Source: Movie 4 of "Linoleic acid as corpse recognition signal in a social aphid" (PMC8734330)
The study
The authors work on Tuberaphis styraci, a social aphid that lives in large plant galls and has a sterile second-instar soldier caste. They keep insects from field-collected galls on an artificial diet rearing system, and ask how colony members tell dead aphids from live ones and what chemical cues could be involved.

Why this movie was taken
It is part of the basic description of soldier behaviour towards colony waste, here with an aphid cadaver present on an artificial diet plate. Ordinary colour view from above, single panel, no fluorescent marker or genetic manipulation. The pale insects with legs and antennae are live aphids, including soldiers; the small dark brown, shrivelled body in the first frame is the cadaver. The pale surface is the diet plate, its edge is towards the right, and the dark area is outside it. Faint caption text is overlaid in places. The soldiers' age, the time since the cadaver died, frame interval, playback speed and scale are not given for this movie.

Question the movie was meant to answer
How do soldiers behave towards a dead aphid on the diet plate, and what, if anything, happens to the body?

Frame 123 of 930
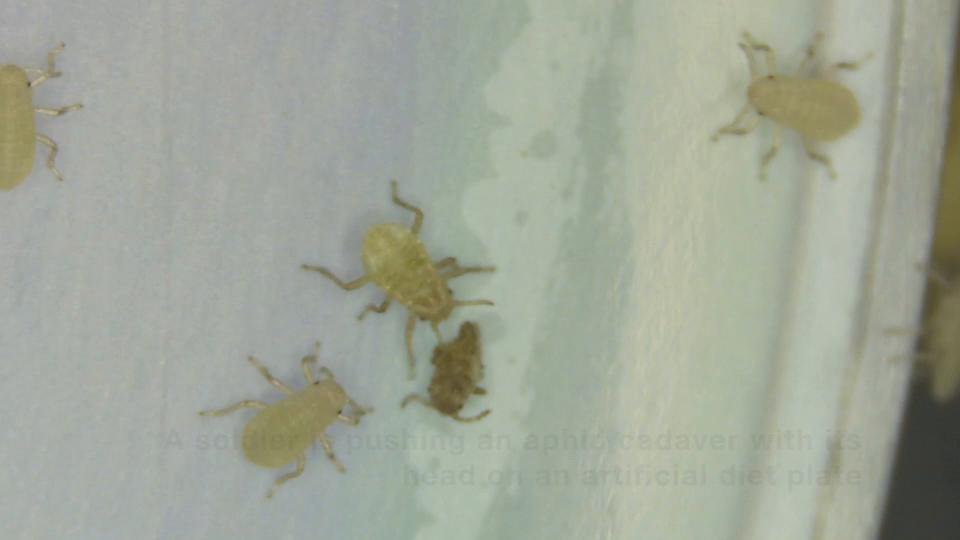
Tuberaphis styraci lives as a clonal colony inside a gall, where cadavers, shed skins and honeydew build up among the aphids and could foul the space or spread disease. In this species, sterile second-instar soldiers defend the colony and also clear waste by pushing it with the head (PMC7806863). On the diet plate, which stands in for plant tissue, the test is whether a soldier singles out a dead nestmate and moves it. Recognition probably depends on contact or close-range chemistry sensed by the antennae and mouthparts; in ants, termites and honeybees, oleic and linoleic acids of low volatility mark corpses (PMC6053982).

One aphid, presumably the soldier named in the caption, is already engaged: one antenna touches the near part of the shrunken, dried cadaver and the other reaches forward past it, while the head stays just short of the body and the legs are splayed. This posture fits inspection, or a break between pushes, and a single frame cannot show force or movement. Its darker, more patterned head and thorax differ from the uniformly pale aphids nearby, perhaps reflecting caste or age. Another aphid stands close, facing the pair without touching the body, and the others are well away, so only one individual is handling the cadaver. The body still lies on the plate, well inside its edge.

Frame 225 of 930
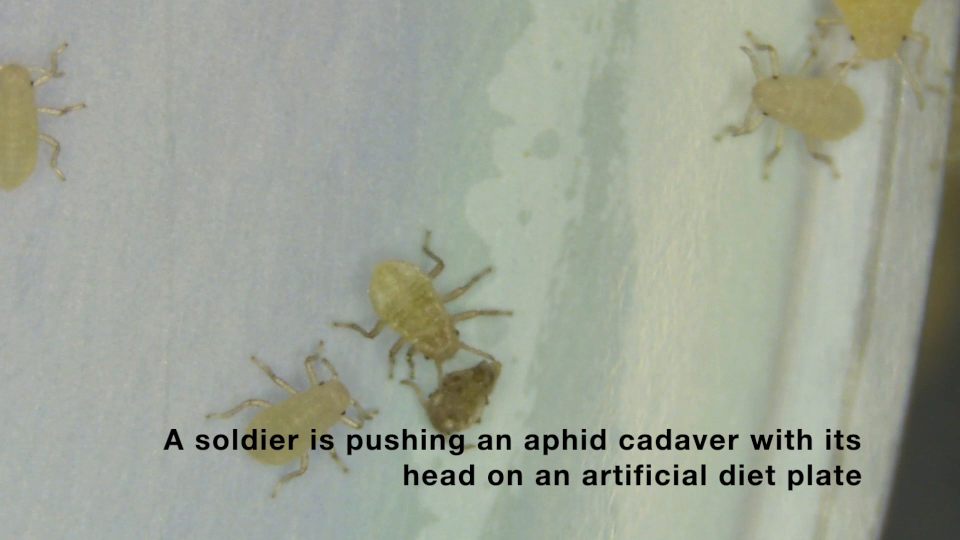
The soldier has now moved the cadaver, which settles the earlier doubt between inspection and pushing. At first it mostly keeps its head at or just short of the near end and touches the body with its antennae, while the corpse barely moves. It then steps forward, and the cadaver swings through nearly 30° and slides by less than a third of its own length. The swing suggests off-centre force: a light, dried body pushed near one end pivots before it travels.

The soldier resets its legs as it follows, probably gaining grip for each shove, and its antennae now span the cadaver's near face. They could be steering contact, rechecking surface chemistry, or both.

The displacement runs roughly along the plate rather than toward its edge, so there is no sign yet of directed disposal. The close neighbour stays put, and a larger, yellower aphid, perhaps a later stage, arrives beside the one near the edge without approaching the corpse. Handling remains one soldier's work.

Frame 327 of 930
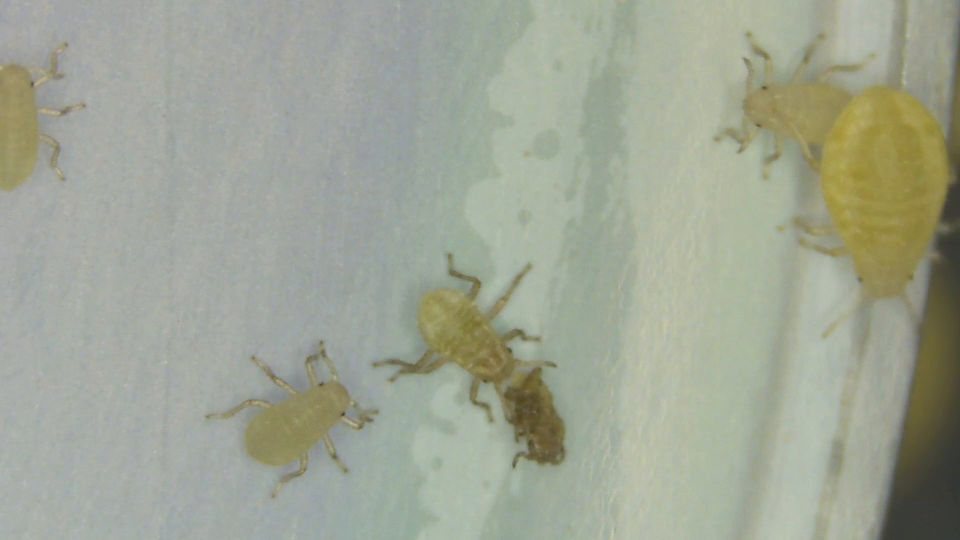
The soldier goes from touching the cadaver to sustained head-first pushing, and the body now moves almost straight toward the plate's edge. At first it keeps its head slightly back while its antennae reach either end of the corpse, which turns and shifts only a little. It then presses its head in, and the cadaver abruptly swings until its long axis roughly matches the soldier's own. A rougher face comes up at the same moment, so the body has probably rolled as well as pivoted. The soldier walks forward behind one end, and the corpse ends up over four-fifths of its length from where it began.

This sequence fits antennal contact guiding or sustaining the push, although contact chemistry cannot be tested here. The legs step while the head stays close to the load, so walking probably supplies the thrust.

The earlier along-plate movement has become a mainly edgeward one, but that may simply follow the soldier's heading and the corpse's roll rather than a sense of where the edge lies. The nearest neighbour stays in place, perhaps feeding, while the large aphid walks along the rim, partly over a smaller one, and ignores the corpse.

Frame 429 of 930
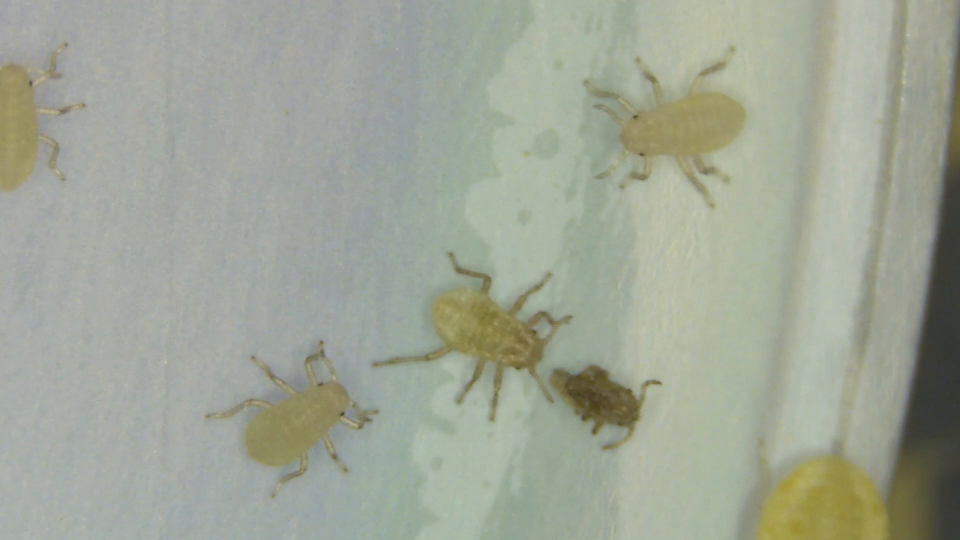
The soldier pushes the cadaver again and then pauses, so removal proceeds in bouts rather than as one continuous shove. It first presses its head against the near end, backs off slightly with its antennae on either side of the body, then closes in again. By the end of this bout the corpse has swung round and moved almost three-quarters of its length, mostly toward the plate's edge. Its changed outline and newly exposed legs suggest it also rolled.

For the rest of the interval the cadaver lies still and the soldier stands just behind it, antennae forward, with a small gap between its head and the body. It may be resting, sampling odour at close range or preparing another push. Its continued orientation toward the corpse argues against abandonment.

The edgeward progress continues, now slanting somewhat along the rim and back against the earlier drift, so the track is not a straight line to the edge. Repeated outward steps still cannot show that the soldier senses it. The large aphid walks away along the rim and the smaller one moves inward, neither joining in.

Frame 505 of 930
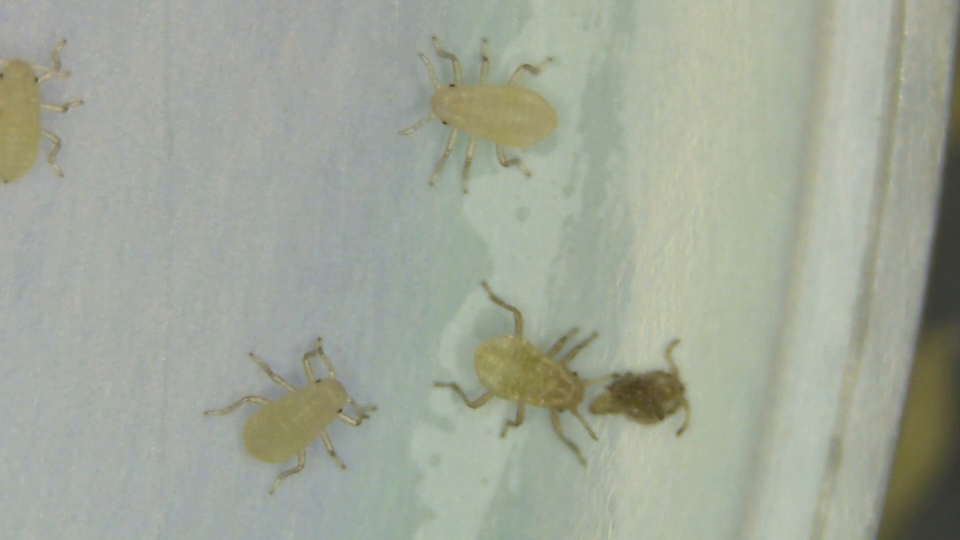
The soldier resumes pushing, so the earlier pause was a break within the task rather than abandonment. It closes the gap, presses its head against the cadaver's near end and then alternates short shoves with slight withdrawals, during which its antennae still reach the body. The first push swings the corpse into line with the edgeward path. Later ones add small advances, for a total of somewhat under half a body length.

This rhythm suggests that the soldier pushes, re-grips and perhaps rechecks the load by touch or contact chemistry. Its feet shift forward between contacts, consistent with leg-driven thrust. The slow gain probably reflects friction or sticking, since the dried legs and uneven body could catch on the surface.

Movement is now almost directly edgeward, continuing the last bout's trend. That strengthens the case for displacement outward, but a maintained heading would look the same. The upper aphid walks inward without diverting to the corpse, and the nearest neighbour stays put, so a cadaver close by does not recruit every colony member.

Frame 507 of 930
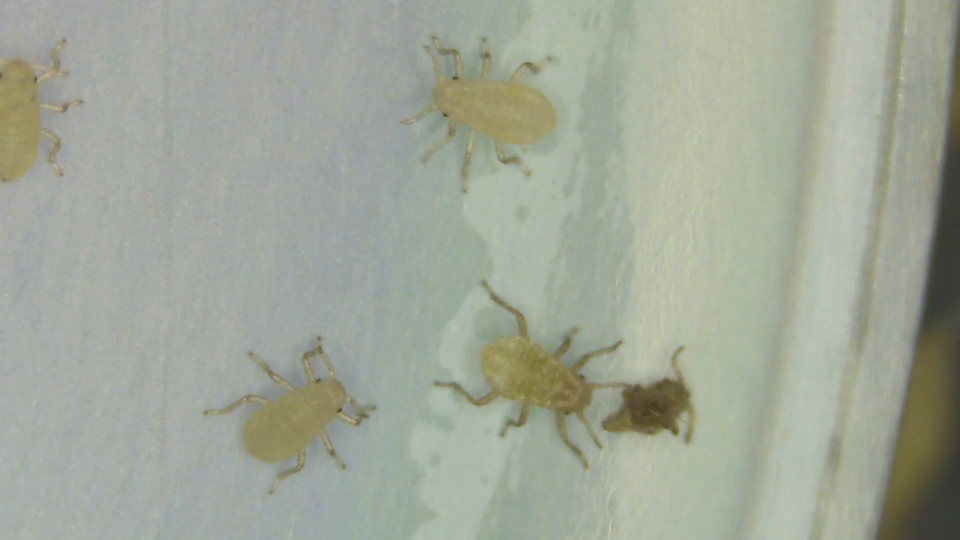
The cadaver tips over in one brief step, turning more than it travels, while the soldier leans toward it. The corpse shifts by about a sixth of its length, partly toward the plate's edge and partly along it. Its outline changes and a rougher face turns upward, so it has probably rolled partly about its long axis. A dried, irregular body with projecting legs would tend to rock over the points where it catches, so a small force could turn it.

The force itself is not seen. The soldier's head is slightly clear of the corpse both before and after the step, although one antenna still reaches the near side. A very quick head shove between these views, a nudge from an antenna or a snagged leg springing free could each have done it. Its hind feet stay planted while its body shifts slightly forward and one leg on the side away from the nearest neighbour reaches ahead, which fits a lean from anchored legs followed by a new foothold.

The nearest neighbour stays still, and the upper aphid only shifts its legs and antennae, so the work remains with one soldier.

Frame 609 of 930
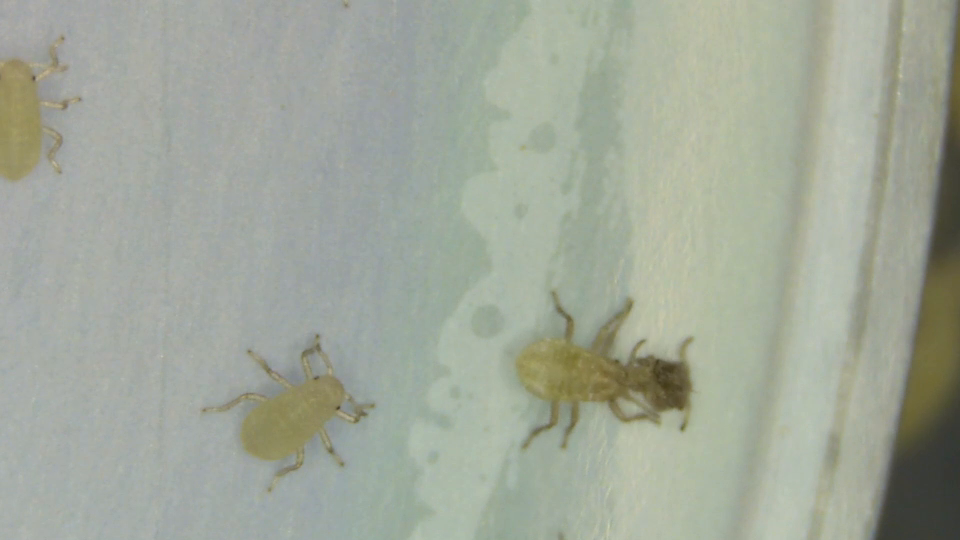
The soldier keeps working at the cadaver, but this bout mostly turns it and gains almost no ground toward the edge. At first it stands with its head at or just short of the corpse and its antennae reaching the near face, shifting its feet while the body hardly moves. It then steps in, presses its head against the corpse and nudges it slightly edgeward.

That small gain is then lost: soldier and cadaver shift back together, and the corpse pivots until the soldier faces it almost squarely toward the edge. Backward travel cannot come from pushing alone. The soldier's head and front legs now lie against or over the near end, so it may be hooking the body, or a dried leg may have snagged on it. Tugging could free a stuck load or realign it, but neither purpose can be shown here.

The upper aphid walks out of view and the nearest neighbour stays put, so no helper joins.

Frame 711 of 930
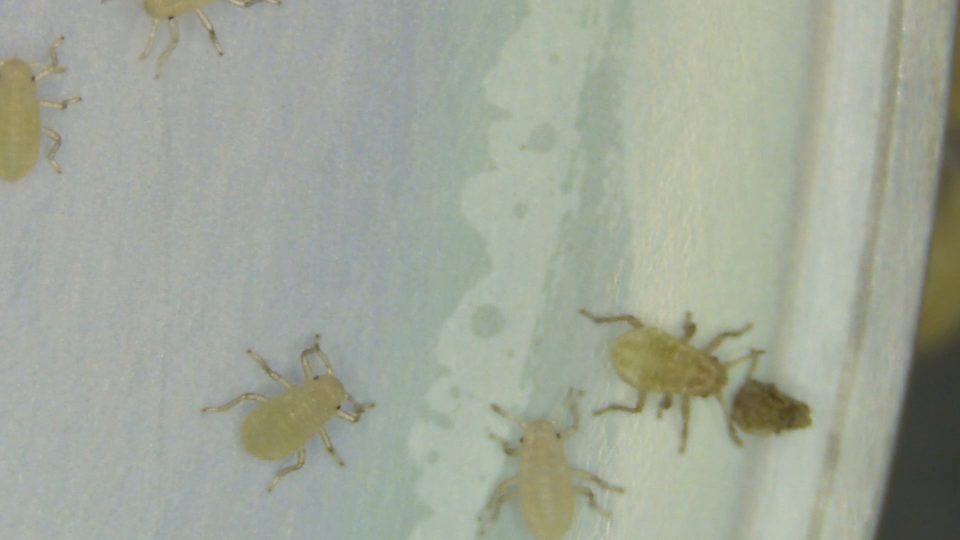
The soldier regains the lost ground and the cadaver reaches the plate's rim, making this the most productive edgeward bout so far. The soldier first presses its head against the near end and advances with the load by about half a corpse length, then stalls. One very fast displacement follows: the corpse shoots about two-thirds of its length ahead and comes to rest with a different, smoother face upward, so it has probably rolled over.

The soldier hardly moves during the jump and is left behind with a clear gap, so it does not walk the load over this distance. A catching leg or sticky contact may have given way under thrust and sprung free. Electrostatic repulsion is another candidate: in a companion movie, the caption attributes the sudden loss of a honeydew ball pushed by a soldier on a diet plate to static electricity. Neither can be tested here.

The gap also shows that any hooking or snagging in the last bout was temporary. The corpse then lies still while the soldier edges closer, its antennae spanning the near side and one reaching a projecting leg, as in earlier pauses.

A pale aphid walks in behind and brings an antenna close to the soldier's hind leg, perhaps touching it, but does not join in. The original neighbour stays put. The cadaver has reached the rim without leaving the plate.

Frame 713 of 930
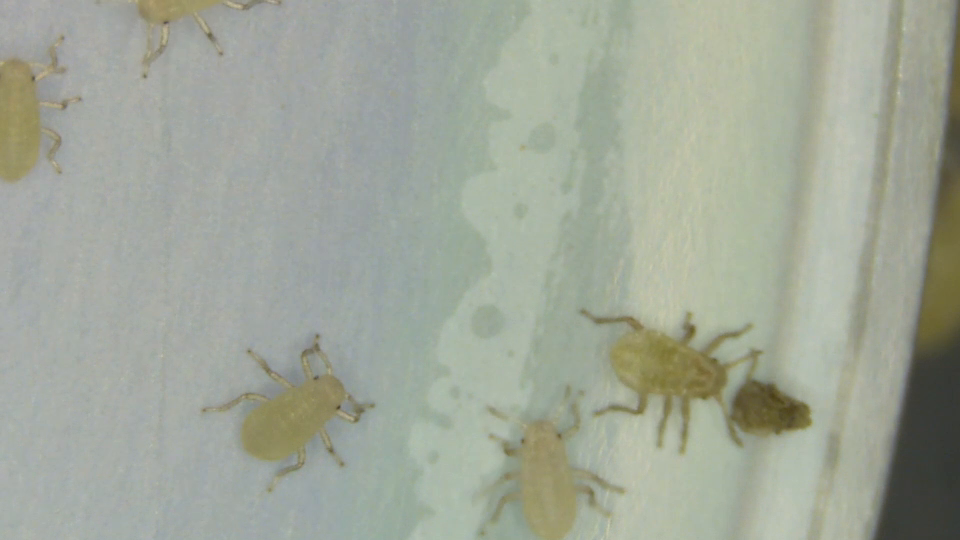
The soldier resets its footing without moving the cadaver, so this is a brief posture change within the pause rather than a new shove. On the side toward the newly arrived pale aphid, its middle leg goes from a short, tucked or lifted pose to fully extended, beside the front leg. The other legs and the body hold their positions. Moving one leg while the rest stay planted would keep the soldier stable and may set up grip for the next push, though restless shifting would look the same.

Its antennae still reach either side of the corpse while a small gap separates head and body, so it probably keeps receiving touch or chemical input without applying thrust. The corpse stays still at the rim.

The pale aphid behind shifts its antennae slightly, with a visible gap to the soldier's hind foot, so contact between them remains unproven. It gives no help.

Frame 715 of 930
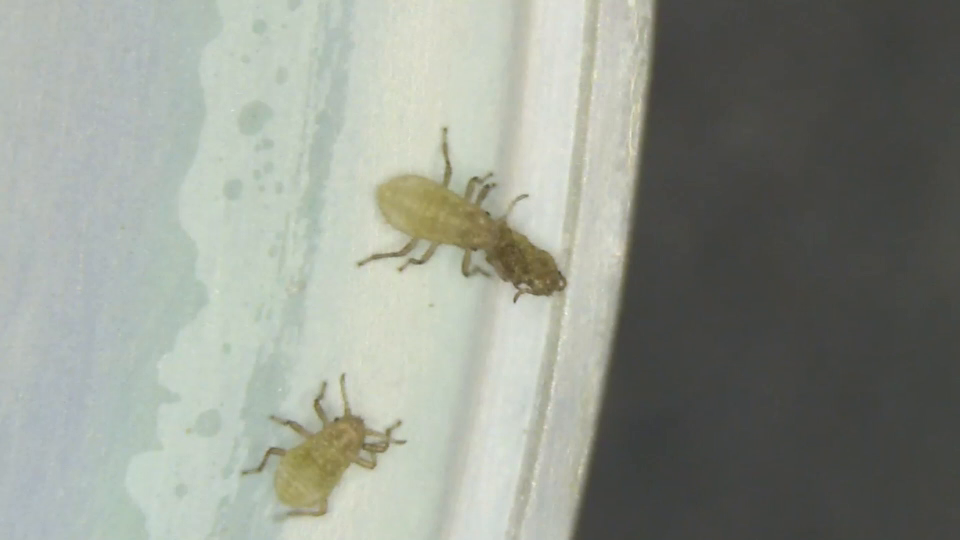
Cadaver handling is now seen at the outer rim, with an aphid pressed head-first against the near end of a corpse. The whole scene changes at once: the earlier neighbours are gone and a different stretch of rim is shown, so this is an edit, and the approach to the rim cannot be read as one fast shove. The corpse now lies almost in line with the pusher's body, its far end against the groove just inside the plate's outermost edge, and its shrivelled legs project there. The groove may catch it and demand more force, and the pusher's splayed legs look braced for that.

Neither participant can be assumed to be the same. The pusher's abdomen looks longer and smoother than the earlier soldier's, while the aphid standing nearby, with a rounder abdomen and darker, patterned head and thorax, resembles that soldier more. The corpse looks more slender than the body last seen, which rolling alone could explain, but the opening title speaks of soldiers and cadavers in the plural. This may be a handover or a separate removal, so the earlier reading of one soldier's work does not extend past this break. The second aphid does not touch the corpse, which has not yet left the plate.

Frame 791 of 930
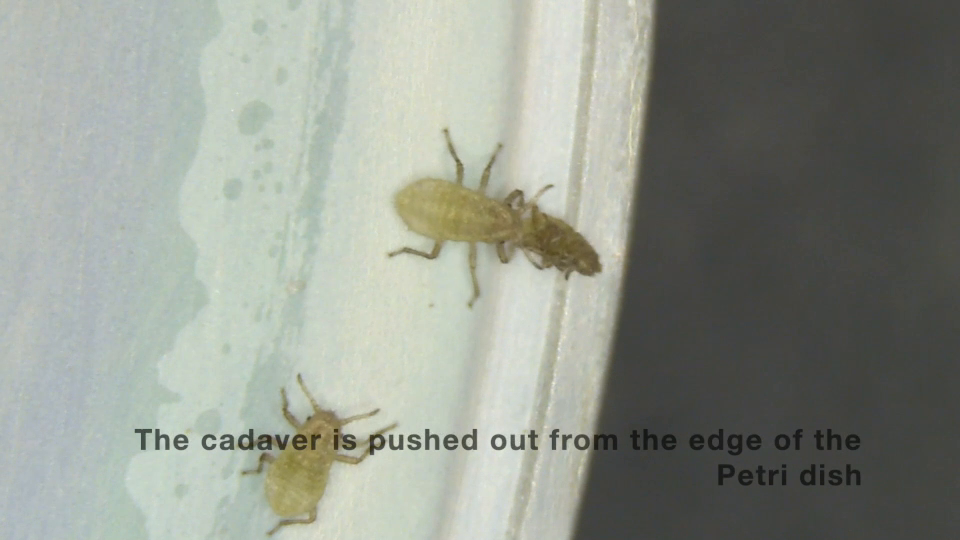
The pusher works the cadaver partly over the groove, so its far end now rests on the outermost lip while the rest still straddles or lies inside the groove. At first the pusher keeps its head against the corpse and repositions its front and middle legs while the load barely moves. The corpse then abruptly swings by nearly 20° and slips about a quarter of its length, mostly along the rim. A gap opens as the pusher's head draws back slightly, while its hind foot stays in place. This stall-and-release pattern supports the earlier idea of snagging, although the swing itself brings little outward gain.

The pusher then closes the small gap, steps its hind leg forward and makes the main advance by slower pushing, about a third of a corpse length outward. Its front legs now lie close to the corpse's near end, where they could brace or steady it.

The caption names the outcome as ejection from the Petri dish, but a little over half of the body is still inside the groove's midline. Persistent pushing this far strengthens the case for removal rather than mere displacement. The second aphid shifts its stance and antennae but gives no help.

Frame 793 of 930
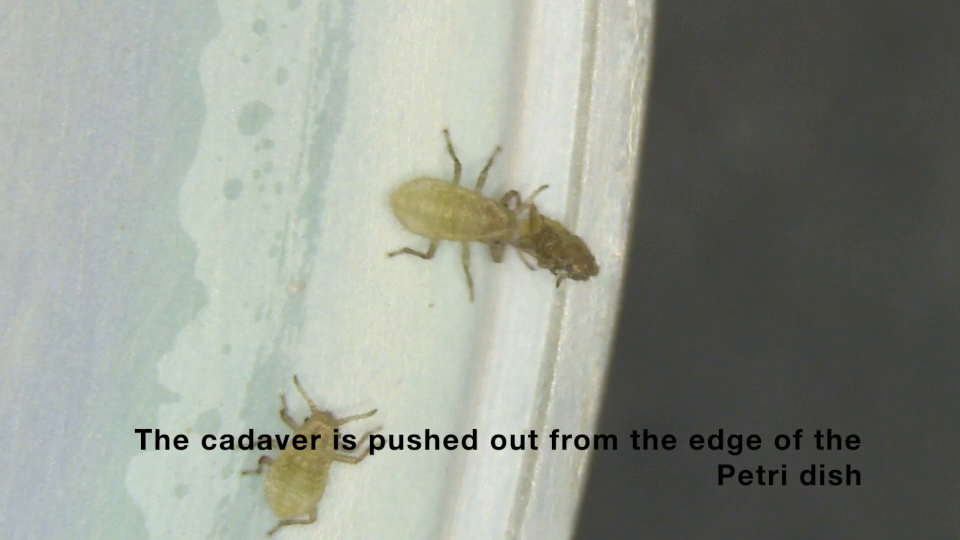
The pusher rocks back slightly and the cadaver turns in place, so this brief step reorients the load and gains no ground toward the edge. The pusher's abdomen shifts backward by a small fraction of its length while its hind foot stays planted, which suggests that the legs flex or yield rather than step away. Its head stays against the corpse's near end. The corpse's far tip also slips back very slightly, its outline broadens, and a different dark face and projecting leg come into view, so it has probably rolled partly about its long axis.

The small shared recoil resembles the earlier backward shift and again fits temporary hooking, or a dried leg catching at the groove and springing back. Rolling could free such a snag, but nothing here shows that the pusher turns the body for that purpose.

The cadaver still straddles the groove with its far end on the outermost lip, and the second aphid only adjusts its antennae and a leg, giving no help.

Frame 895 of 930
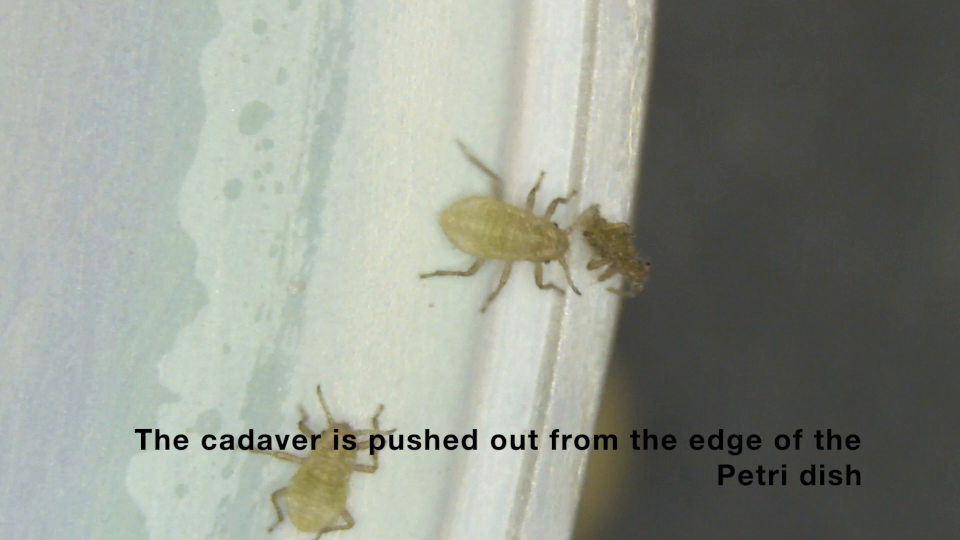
The pusher brings the cadaver to the brink, and nearly half of it, with its far end and some dried legs, now overhangs the dish edge. The advance comes in two stages. In the first, contact pushing gains some ground, then the pusher draws its head back and leaves a clear gap, which shows that the coupling suspected in the last two recoils was temporary. It steps back in with its antennae reaching the corpse before its head, again consistent with contact sensing guiding each shove. The corpse turns and slides past the groove, about a third of its length farther out than at the start.

It then stalls and slips back slightly. In the second stage, with the pusher's head at its near end, it slides outward by about the same amount and rolls, bringing several legs into view. With the groove already almost cleared, rolling may instead help the body over the outer rim. The pusher has followed by about a third of its own length, and its front feet are now at the groove. It stops with a small gap to the corpse, antennae still forward.

Roughly half of the body remains on the lip, so ejection is close but not yet seen. The second aphid still gives no help. A blurred pale shape just beyond the rim could be another aphid lower on the dish.

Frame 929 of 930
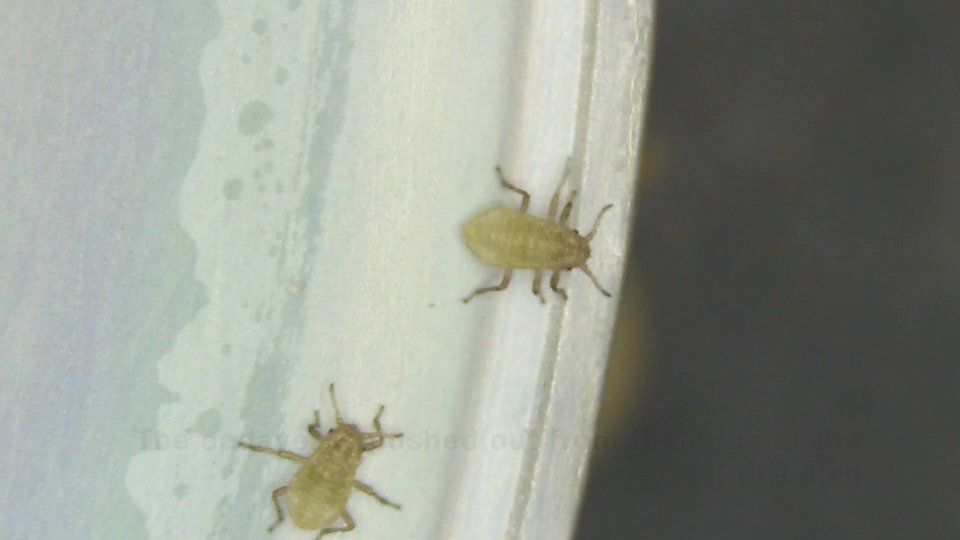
The pusher ejects the cadaver from the dish, completing the removal. It first keeps its head at or just short of the near end and gains only about a fifth of the corpse's length, swinging a hind leg forward to a new foothold as it follows. The corpse, by then more than half overhanging, vanishes over the rim in a very brief step. Slow leg-driven shoves probably carried its weight past the tipping point, after which gravity finished the job, though the fall itself is not caught. A blurred, brownish patch appears beyond the rim just after the loss, about a corpse length along it, and then stays put. It may be the corpse lower down, out of focus, or another aphid.

The pusher does not follow. It stays on the lip with its antennae spread over the empty edge and only shifts its legs. Loss of contact with the load may end pushing, or the antennae may detect the drop; the movie ends too soon to separate these.

The second aphid never helps. Persistence through snags, recoils and pauses supports true disposal, but this movie cannot show which cue marked the body as dead, and the edit leaves open whether one soldier did it all.

